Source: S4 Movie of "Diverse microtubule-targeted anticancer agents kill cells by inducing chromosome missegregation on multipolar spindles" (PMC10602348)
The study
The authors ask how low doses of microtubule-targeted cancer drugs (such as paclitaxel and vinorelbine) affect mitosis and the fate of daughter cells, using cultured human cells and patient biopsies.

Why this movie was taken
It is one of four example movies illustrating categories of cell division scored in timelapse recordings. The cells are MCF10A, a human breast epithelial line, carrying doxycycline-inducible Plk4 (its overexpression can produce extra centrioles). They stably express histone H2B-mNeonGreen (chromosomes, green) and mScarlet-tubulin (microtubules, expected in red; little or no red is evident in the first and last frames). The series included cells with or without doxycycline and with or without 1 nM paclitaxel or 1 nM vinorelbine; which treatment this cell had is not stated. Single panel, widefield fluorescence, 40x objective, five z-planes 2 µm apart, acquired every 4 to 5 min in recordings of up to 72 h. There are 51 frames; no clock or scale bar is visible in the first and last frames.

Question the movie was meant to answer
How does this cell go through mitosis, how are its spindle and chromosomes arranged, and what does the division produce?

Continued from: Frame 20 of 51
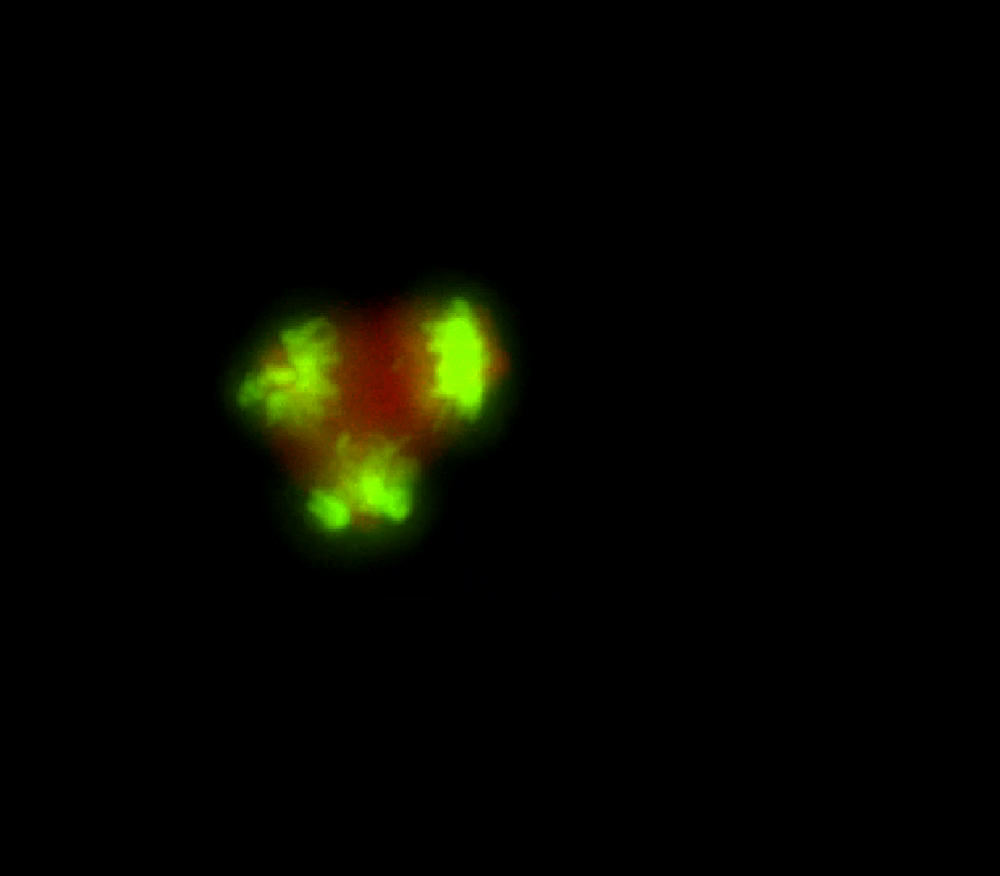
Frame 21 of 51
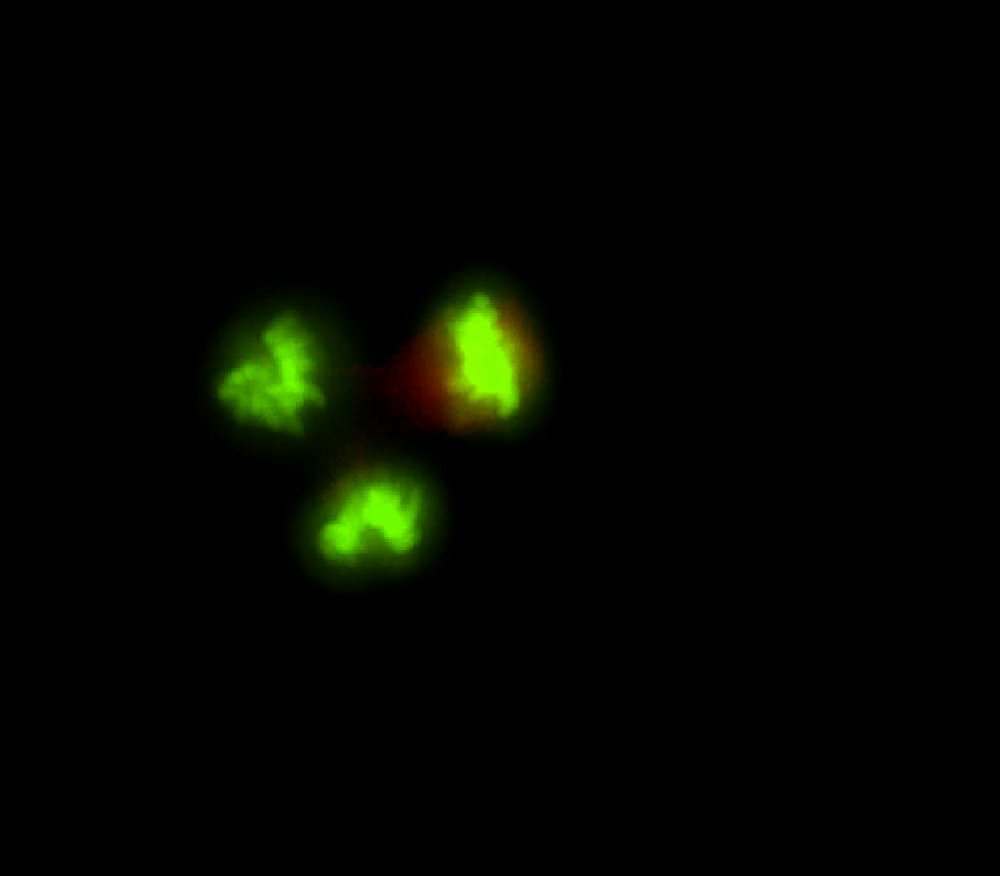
The cell is passing through late anaphase and its cytoplasm is dividing three ways, about 60-75 min after probable envelope breakdown. All three chromosome sets have moved farther apart, as expected from midzone sliding and cortical pulling. The cytoplasm between them has drawn in, so the earlier indentations were indeed early furrows, probably closing by RhoA-driven actomyosin contraction. Complete abscission cannot be judged.

The trailing chromatin has joined its set, now an arch opening toward its pole, and no bridge is visible between sets. Any merotelic chromosomes there were therefore probably only delayed, though correct partner choice does not follow. The sets still differ in shape and brightness, so unequal inheritance remains likely.

Visible tubulin now remains mainly around the compact bar, tapering toward the centre, with only faint traces leading to the other two. The taper probably contains compacted midzone microtubules, but dim signal and focus make uneven tubulin partitioning uncertain.

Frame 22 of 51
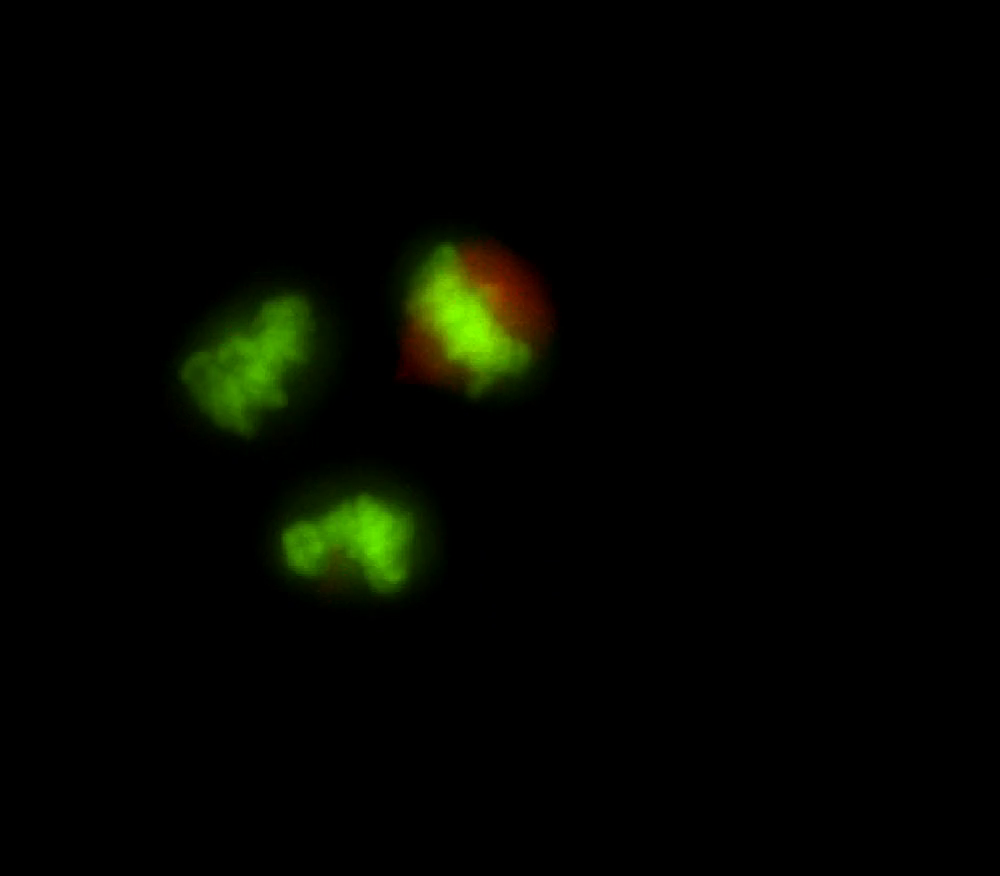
The three chromosome sets are probably entering telophase, about 64-80 min after probable envelope breakdown. In each, H2B-mNeonGreen has become dimmer and broader, with rounded, blurred edges replacing the sharp arms. This fits early decondensation as Cdk1 substrates are dephosphorylated and envelope membrane begins to reassemble on chromatin, although no envelope marker is present. Inheritance is unequal: the bar holds about 40% of the H2B signal, the arch 32% and the ragged set 28%, whereas the two daughters of a companion bipolar division share it about 49:51. H2B is only a proxy for chromosome number.

The sets have moved farther apart, most clearly the bar and the arch, and no chromatin links them. The bar now lies in a rounded, tubulin-rich body that ends in a short point facing the others, as if its furrow has narrowed around a midzone remnant. Over nine-tenths of the visible tubulin is here, and it stops abruptly at this edge. Tubulin in a freely shared cytoplasm should spread further, so the bar is probably in its own daughter, although a thin bridge may persist and abscission remains unproven. A weak tubulin patch lies in the arch's hollow, where its pole would be.

The arch has a rounded lobe joined by a thinner neck. If the envelope follows this outline, a lobed nucleus or separate micronucleus could form.

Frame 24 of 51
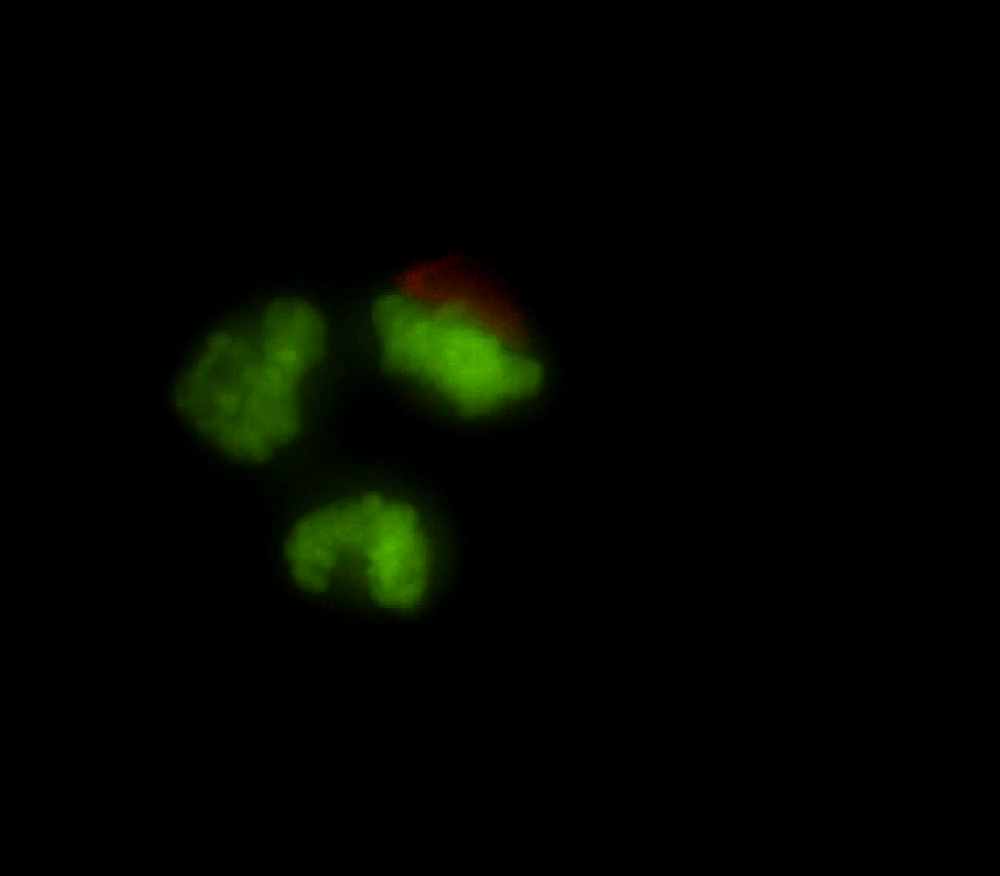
The three chromosome sets are progressing through telophase, rebuilding separate nuclei about 72-90 min after probable envelope breakdown. Each has expanded, smoothed and dimmed, most clearly the formerly ragged set. This change has continued over two intervals, so decondensation is a better explanation than focus alone, and chromatin-bound membranes are probably sealing and importing proteins.

The nuclei inherit shape from the spindle. The arch's neck has thickened and its rounded lobe has merged into a horseshoe around the former pole site, making a lobed nucleus now likelier than the micronucleus I raised earlier. The ragged set is also lobed, around a dim hollow.

Segregation has ended, and the sets have settled back slightly. The gap between the bar-shaped and ragged sets has roughly halved, but mainly because the bar rotated and both sets swelled: their centres are only about 8% closer, and the bar and horseshoe centres about 14% closer. Daughters respreading explains such a small recoil. Furrow regression is less supported, because no tubulin has appeared around the ragged set, though a low level could be invisible. The tubulin on the bar's midzone side has almost disappeared, leaving a pole-side cap with a brighter spot at one end, possibly the centrosome. This fits spindle disassembly.

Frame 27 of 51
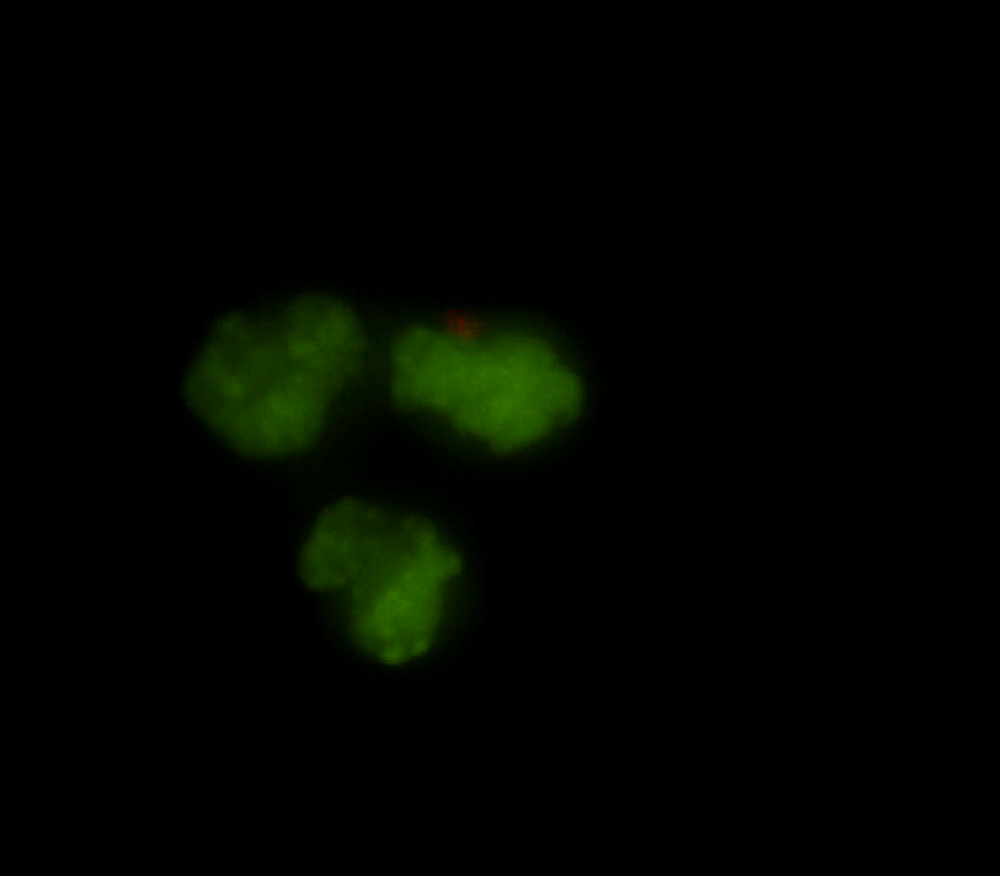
The three chromosome sets are becoming early G1-like nuclei, about 84-105 min after probable envelope breakdown. Each has expanded further while its H2B-mNeonGreen dimmed and lost chromosome-scale texture, as expected when chromatin decondenses and a sealed envelope grows by nuclear import. The bar-shaped set has thickened most obviously.

The horseshoe opened as one limb swung outward, then its hollow became shallower as the chromatin swelled. It is now a lobed nucleus with a deep cleft and a small knob, still without a detached micronucleus. The ragged set's hollow has also faded, though its lobes persist.

Beside the bar, the broad mScarlet-tubulin cap shrank within one interval to the spot at its end, which then dimmed and now lies in a shallow nuclear dent. This strengthens its reading as a centrosome losing mitotic nucleation capacity. The gap between the bar and ragged nuclei has narrowed again, but only because both swelled and changed shape: their centres have not approached, so nothing here suggests that they are being drawn together in one cell. No nuclei have fused; without a membrane marker, three separate daughters are not proved.

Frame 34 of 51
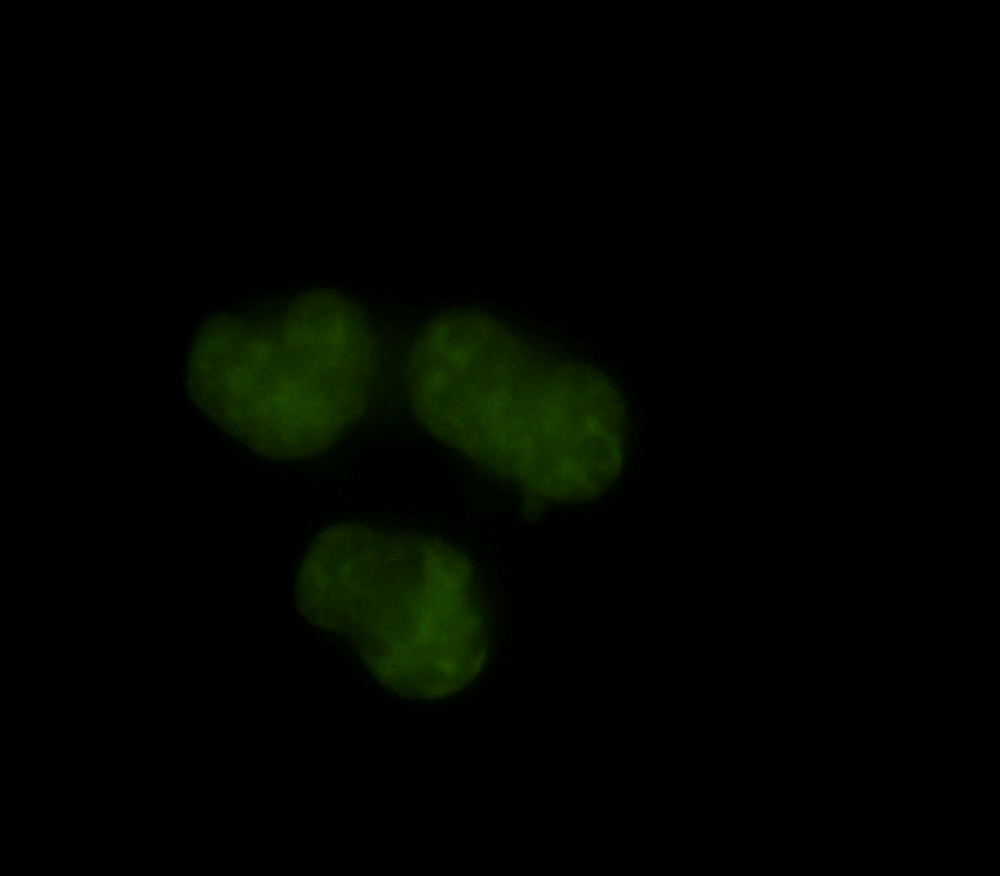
The three nuclei are growing through early G1, about 112-140 min after probable envelope breakdown. All have swollen gradually as their H2B-mNeonGreen dimmed, as expected when import enlarges the nucleus and dilutes chromatin, although bleaching may contribute. Expansion is also rounding out mitotic shapes: the horseshoe's cleft has become a shallow bend and its knob has merged into the outline, arguing further against a micronucleus there. The ragged set's nucleus keeps its notch.

The bar-derived nucleus has developed a small, dim stub on its inner side, first a slight bump and then a narrow protrusion that persists. It could be a nuclear bleb, or chromatin drawn out by a bridge too thin to see, so the absence of a visible bridge earlier does not prove clean separation. Beside this nucleus, the tubulin spot vanished within two intervals, completing the loss of visible mitotic nucleation.

The nuclei remain separate and are no longer converging, but this cannot distinguish three daughters from one multinucleate cell.

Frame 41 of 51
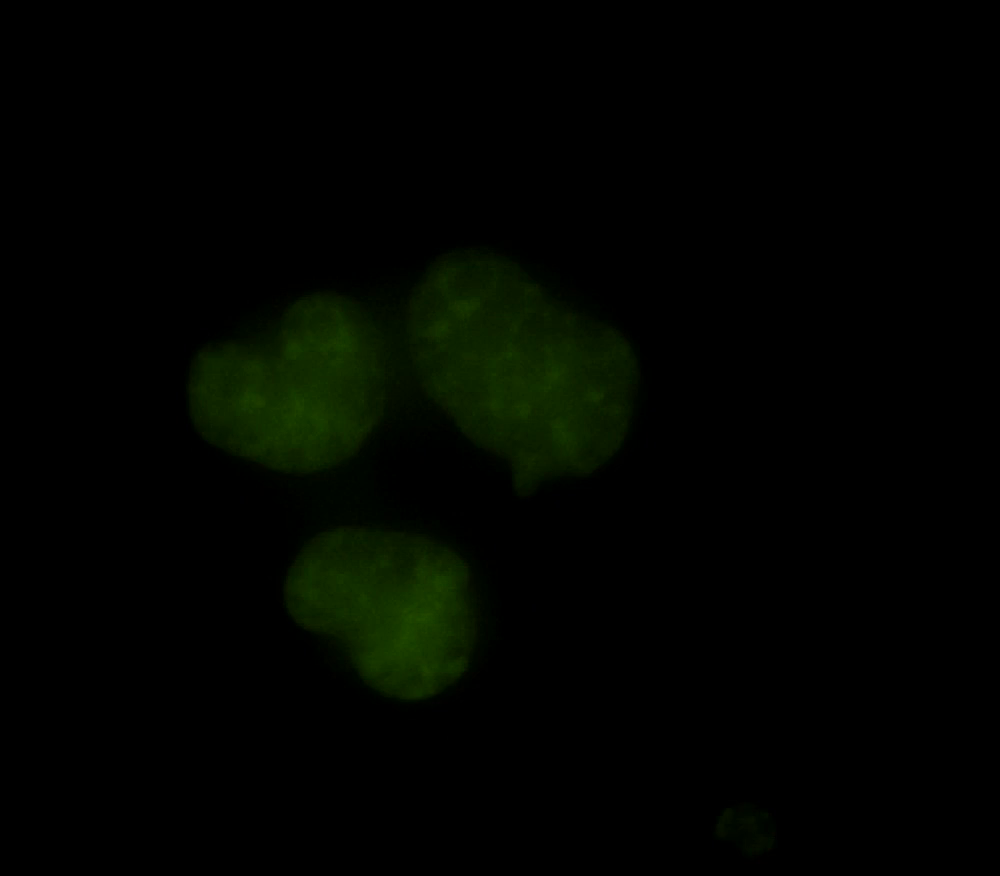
The three nuclei are still expanding separately in what is probably early G1, about 140-175 min after probable envelope breakdown. The bar-derived nucleus has changed most: it has widened, dimmed and filled in its waist, leaving small discrete H2B-mNeonGreen foci, probably compact heterochromatin. Continued nuclear import and flattening as the cytoplasm respreads would both spread chromatin over a larger area. The horseshoe- and ragged-derived nuclei have changed little and keep their bend and notch.

Over the last three intervals all three nuclei shifted the same way, but the bar-derived one went more than twice as far. It therefore moved away from the horseshoe-derived nucleus and slightly nearer the ragged-derived one, whereas those two kept their spacing. Such independent movement slightly favours separate daughters, but nuclei sharing cytoplasm can also move. Its stub travelled with it and became broader-based rather than stretching, so a bleb or herniation now seems likelier than a taut chromatin bridge.

A faint, granular H2B-positive body has drifted in from outside the field, so it is probably an apoptotic fragment from another cell rather than a product of this division.

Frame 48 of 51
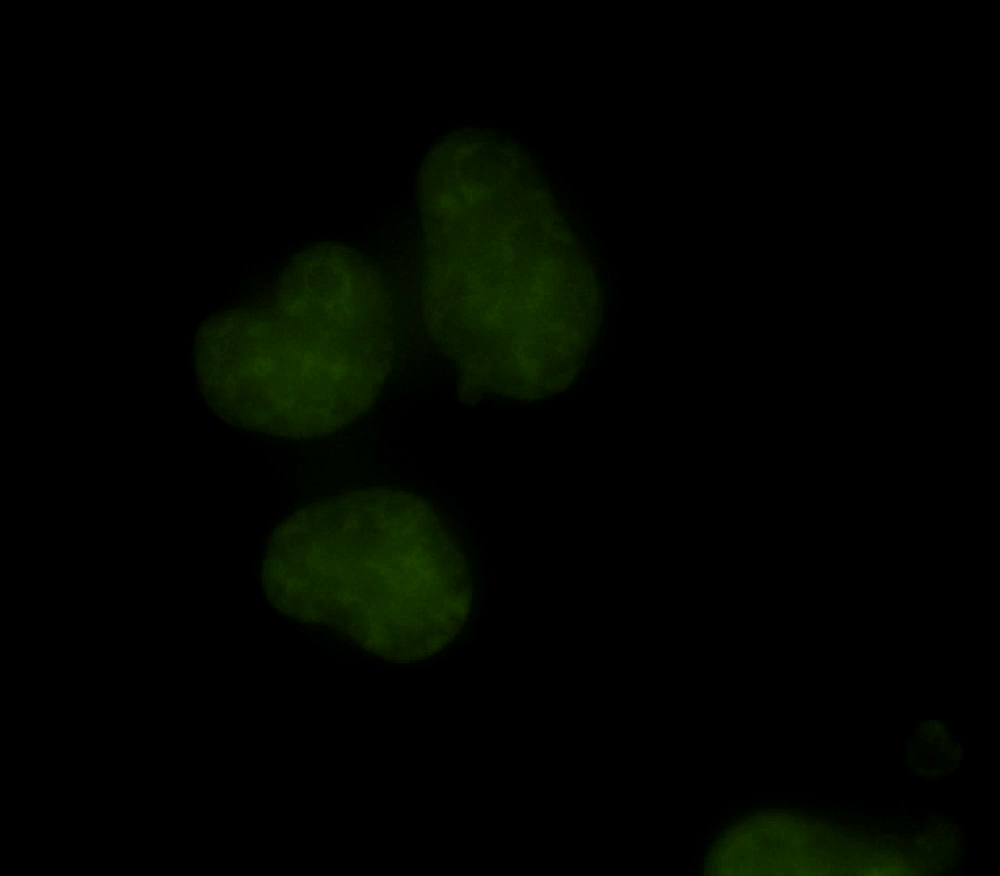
The three nuclei continue through what is probably early G1 without fusing, about 168-210 min after probable envelope breakdown. The bar-derived nucleus has steadily rotated, elongated slightly and moved farther from the horseshoe-derived one, suggesting that cytoskeletal forces transmitted through LINC complexes are repositioning it as the cell spreads or migrates. This modestly adds to the case for separate daughters, though tubulin remains too faint to show cell boundaries. Its stub travels with it and has shortened a little, further weakening the bridge explanation.

The ragged-derived nucleus keeps its notch, and a dim round area edged by brighter H2B-mNeonGreen in one lobe is probably a nucleolus with perinucleolar heterochromatin, consistent with interphase organisation returning. The horseshoe-derived nucleus has broadened and its bend is shallower.

Another cell's nucleus has entered the field. The faint granular body moves ahead of it and a similar one lies beside it, so my free apoptotic fragment may instead be carried by this neighbour, as a micronucleus or engulfed debris.

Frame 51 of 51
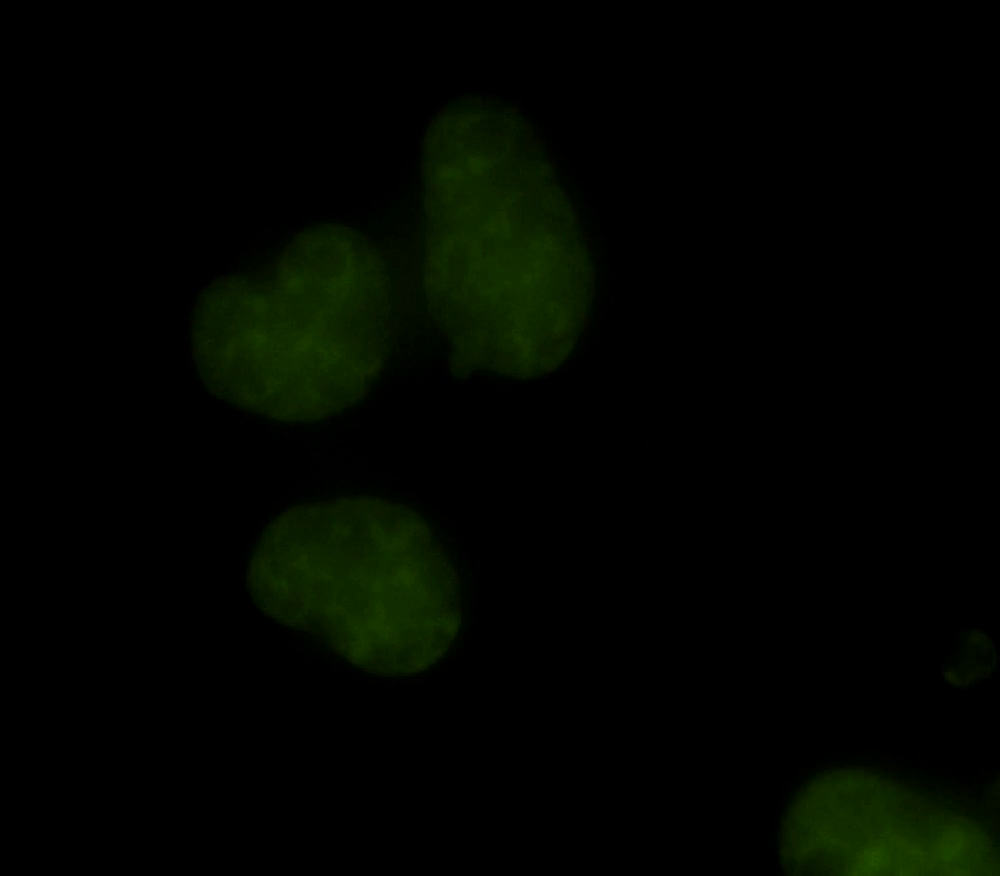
The division ends with three separate nuclei, about 180-225 min after probable envelope breakdown. In the last three intervals the bar- and ragged-derived nuclei shifted the same way while the horseshoe-derived nucleus drifted the opposite way, widening the gap. This favours a separate daughter around the horseshoe-derived nucleus. It is weak evidence that the other two are a binucleate pair: the shared movement is brief, and before it the bar-derived nucleus had been moving away from the horseshoe-derived one while the other two kept their spacing. The bar's earlier tubulin-rich body, with its sharp edge, also argues for its own daughter. In a companion tripolar anaphase, two chromosome sets that entered one daughter joined into a single lobed nucleus; these three have stayed apart. Three daughters are therefore the likelier outcome, though no cell boundary is visible.

The notch, bend and stub persist, and the stub is not stretched as the nuclei part, so a bleb remains likelier than a bridge. The bar-derived nucleus is largest, covering about 38% of the total nuclear area, close to its share of H2B.

The leading granular body changed position relative to the neighbour's nucleus, making engulfed or pushed debris likelier than a micronucleus.

Overall, a four-poled spindle clustered only to three poles, and anaphase proceeded from there. The result was three unequal, probably aneuploid nuclei; the treatment responsible cannot be inferred.

